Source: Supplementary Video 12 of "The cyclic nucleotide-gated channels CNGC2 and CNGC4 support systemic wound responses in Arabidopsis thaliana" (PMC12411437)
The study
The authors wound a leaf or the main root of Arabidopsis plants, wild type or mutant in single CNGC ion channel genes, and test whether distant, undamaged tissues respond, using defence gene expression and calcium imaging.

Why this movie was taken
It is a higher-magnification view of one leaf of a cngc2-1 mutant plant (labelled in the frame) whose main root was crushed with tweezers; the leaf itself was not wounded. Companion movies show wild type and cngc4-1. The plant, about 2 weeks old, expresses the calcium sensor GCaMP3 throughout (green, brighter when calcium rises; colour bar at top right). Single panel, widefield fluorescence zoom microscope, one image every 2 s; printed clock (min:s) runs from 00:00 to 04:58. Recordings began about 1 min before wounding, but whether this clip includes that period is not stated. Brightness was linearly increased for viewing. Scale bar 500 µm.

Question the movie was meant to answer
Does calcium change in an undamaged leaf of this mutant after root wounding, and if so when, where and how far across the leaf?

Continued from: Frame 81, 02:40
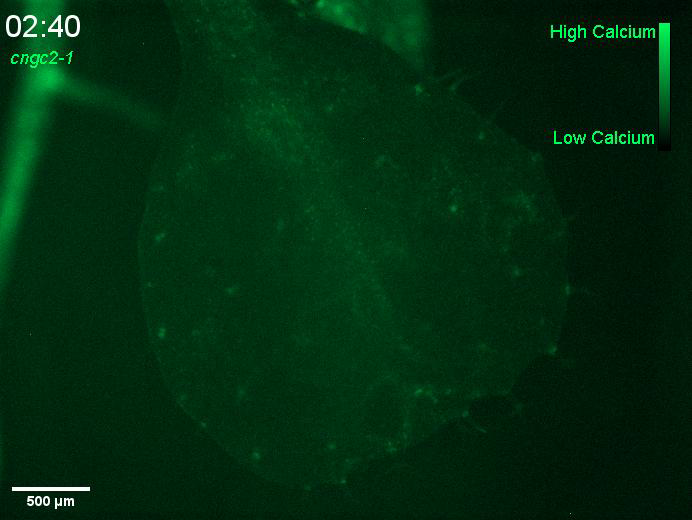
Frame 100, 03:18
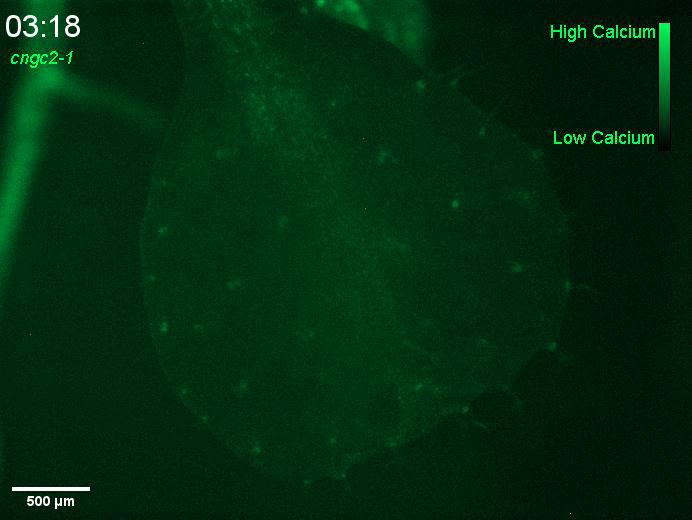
The second calcium rise has passed its peak in both small areas, and they have behaved independently. The bent strand near the tip-side margin peaks at about 02:46, then loses roughly half of its extra GCaMP3 by 03:18, leaving a fainter line and a few points. The basal midrib patch keeps rising until about 02:50 to 03:00, reaching at least the level it had in the first wave, and then starts to fall. Speckles also stay visible in the petiole, as beads in loose lengthwise rows, with little overall change in brightness there.

Those rows suggest separate cells along the vascular bundle raising calcium unevenly, probably in response to wound cue still arriving from the root. No front leaves them for the blade, so their neighbours may still be insensitive or the cue too weak. A small tilt could sharpen the petiole cells, so an extension of the response into the petiole is not established.

The stalk's junction now dims clearly while the stalk beyond it changes much less and the trichome-like points on the stalk-facing margin hold steady. That supports delayed calcium recovery at the junction over bleaching. Outer-margin speckles have nearly gone, and the areoles remain low.

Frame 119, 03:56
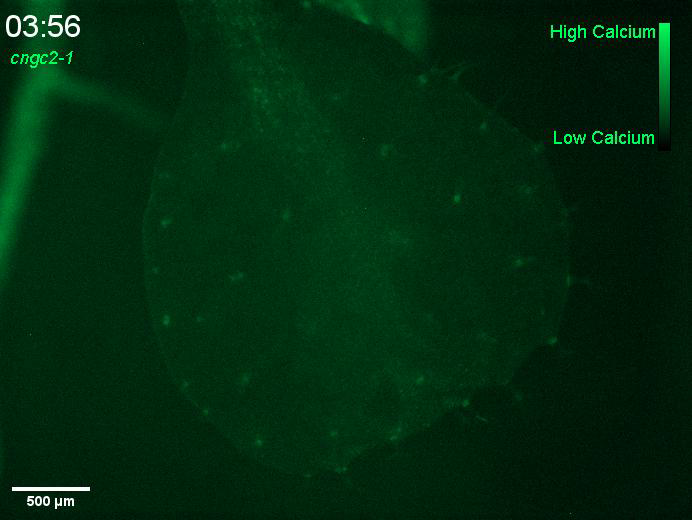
The second calcium rise is now contracting at the leaf base while the blade stays near rest, so the wound response in cngc2-1 is winding down unevenly. In the petiole and basal midrib, GCaMP3 still picks out separate cells in lengthwise rows, but the basal patch has lost more than half of its remaining signal since 03:18. By 03:56 the speckles on the blade side are weaker and the clearest ones cluster where the petiole joins the blade. These cells probably still receive wound cue from the root or clear calcium slowly. No front leaves them, and the tip-side strand shows no renewed rise, leaving only a faint line and points.

The neighbouring stalk's junction keeps dimming while its position holds, supporting slow recovery there. The stalk beyond it now leaves its plateau and dims too, whereas the side branch shows no clear calcium change.

The whole blade drifts about 50 µm toward the petiole side, at the same pace as before the root was crushed. This is therefore slow leaf movement rather than settling after the jolt, and any accompanying tilt may change which basal cells look sharp, so flickering of single beads cannot be read as calcium oscillations.

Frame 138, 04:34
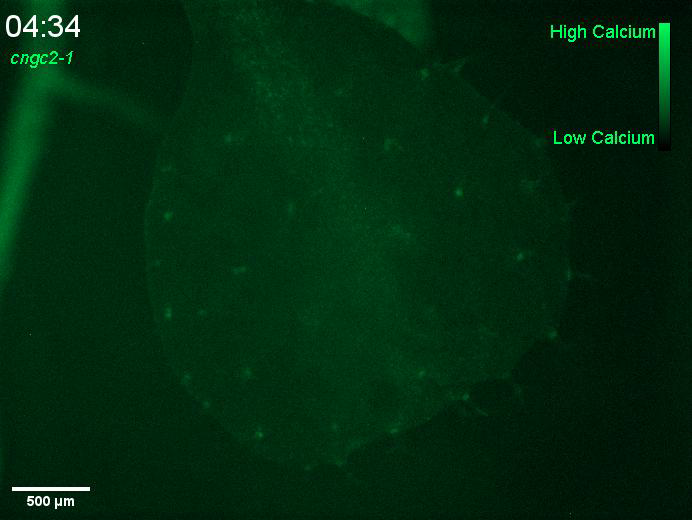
The cngc2-1 leaf is nearly back at rest, and the last local calcium rise, at its base, is fading without starting a new wave. Between 03:56 and 04:34, the cluster of bright cells where the petiole joins the blade loosens into fainter, scattered GCaMP3 speckles. These cells are probably clearing the remaining calcium as the wound cue weakens. No front enters the side veins, the areoles stay low, and only faint traces remain near the tip and outer margin.

The neighbouring stalk and its junction dim a little further while the trichome-like points hold nearly steady, so the slow recovery of that organ continues.

The blade moves another 40 to 50 µm toward its petiole while the stalk junction stays in place. The leaf itself is therefore moving, which rules out simple stage drift. It has crept at about this pace since before the wounding, so the movement is not a response to the crush or settling after the jolt. Slow bending of the petiole or a gradual turgor change could cause it, and the accompanying tilt may explain part of the change in the basal speckles.

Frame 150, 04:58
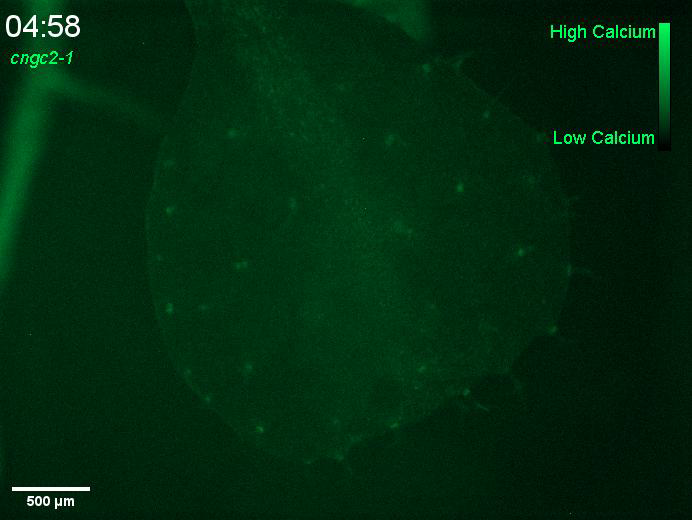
The cngc2-1 leaf ends the recording close to rest, with no new calcium wave in these last 24 s. The GCaMP3 speckles in the petiole and basal midrib fade a little further, so the last raised cells there are probably still clearing calcium. The blade veins and areoles stay low. The neighbouring stalk remains brighter than the blade but is now within a few percent of its pre-wound level, and its junction is within about a tenth, so most of that brightness is standing signal. The blade creeps about another 30 µm toward its petiole, so very small changes in the basal speckles remain uncertain.

Taken together, this leaf answered the probable root crush within about 12 to 15 s. Calcium rose through nearly the whole vein network, peaked around 01:30 and mostly recovered within a minute, although some vein endings peaked only near 02:00. Local second rises followed, a weak one near the tip and one at the base that matched the base's own first rise. CNGC2 is therefore not essential for the signal to arrive or spread along veins, assuming cngc2-1 lacks channel function. Whether it shapes the response's strength, timing or limited entry into mesophyll needs matched wild-type measurements.

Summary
This unwounded cngc2-1 leaf received a signal from the probable root crush and answered with a transient, vein-guided calcium rise. GCaMP3 was low until the plant jolted at about 01:00, probably as tweezers gripped the root. A neighbouring stalk with a side branch, probably a root, brightened from its junction onward by 01:12. A faint rise reached the petiole and basal midrib at 01:12. From 01:14 calcium rose along the midrib, then through side veins and loops toward the tip at about 0.1 to 0.3 mm per second, filling most of the network by 01:28 and peaking at 01:30. Other work reports similar vascular speeds and explains them by bulk flow of amino acids that open glutamate receptor-like channels (PMC9586480). Pressure or electrical signals remain possible here.

Slower sideways spread widened the main bands until about 01:36 to 01:40, leaving many areole interiors low. Pumps and exchangers probably then cleared the calcium, with vein cores often recovering before their flanks. Some vein endings peaked only near 02:00. By 02:14 only scattered cells and the midrib remained raised. Local second rises followed at a tip-side vein (peak about 02:46) and the leaf base (peak about 02:50 to 03:00), without a second wave, and the blade was near rest by 04:58.

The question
Yes, calcium changes in the undamaged leaf. The rise began in the petiole and midrib at 01:12 to 01:14, some 12 to 15 s after the probable crush. It crossed most of the vein network by 01:22 to 01:28 and reached the tip and much of the margin, weakest near the margin facing the stalk. By 01:36 the veins and flanking tissue that had responded covered a little over half of the blade, and by 02:14 the vein signal had fallen to about an eighth of its peak.

The movie answers when, where and how far clearly for this leaf, though delay is inferred because the crush is off-screen. A companion whole-plant cngc2-1 movie, with tweezers visible at the root from 00:58 to 01:02, shows leaf veins lighting at similar times. CNGC2 is thus not essential for arrival if the allele is null. In the companion wild-type leaf the rise starts a few seconds later, peaks only near 02:00, spreads over about four fifths of the blade and lasts longer. That hints that mesophyll recruitment is weaker in the mutant, but one leaf each, at unknown distances from the wound and with separate brightness settings, cannot establish it.

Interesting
Cells flanking some veins kept calcium raised after the cores dimmed: the distal side vein by 01:40, and a late blocky vein ending that split into two lines by 02:14. Sideways spread stopped short of many areole centres. A cue leaking from the xylem and running out could explain this, as could insensitive mesophyll. The pattern is clear, the cause is not. Confocal imaging with cell-type-specific sensors, plus a glutamate reporter, would test it.

Points on the tip margin, faintly visible before wounding, brightened several-fold and outlasted the neighbouring wedge (01:32 to 01:44). They may be hydathodes, which meet the xylem at the leaf margin, or trichome bases. Hydathode markers and xylem-fed dye would help.

Second rises appeared separately at a tip-side vein and the leaf base, building from about 02:10 to 02:16. The basal one matched that patch's own first rise. They could reflect lingering cue and returning sensitivity. Slow leaf creep, already under way before the jolt, makes single speckles unreliable but does not easily explain a rise in average brightness. A ratiometric sensor, replicate plants and detaching the leaf just after the first wave would distinguish local responses from continued supply.

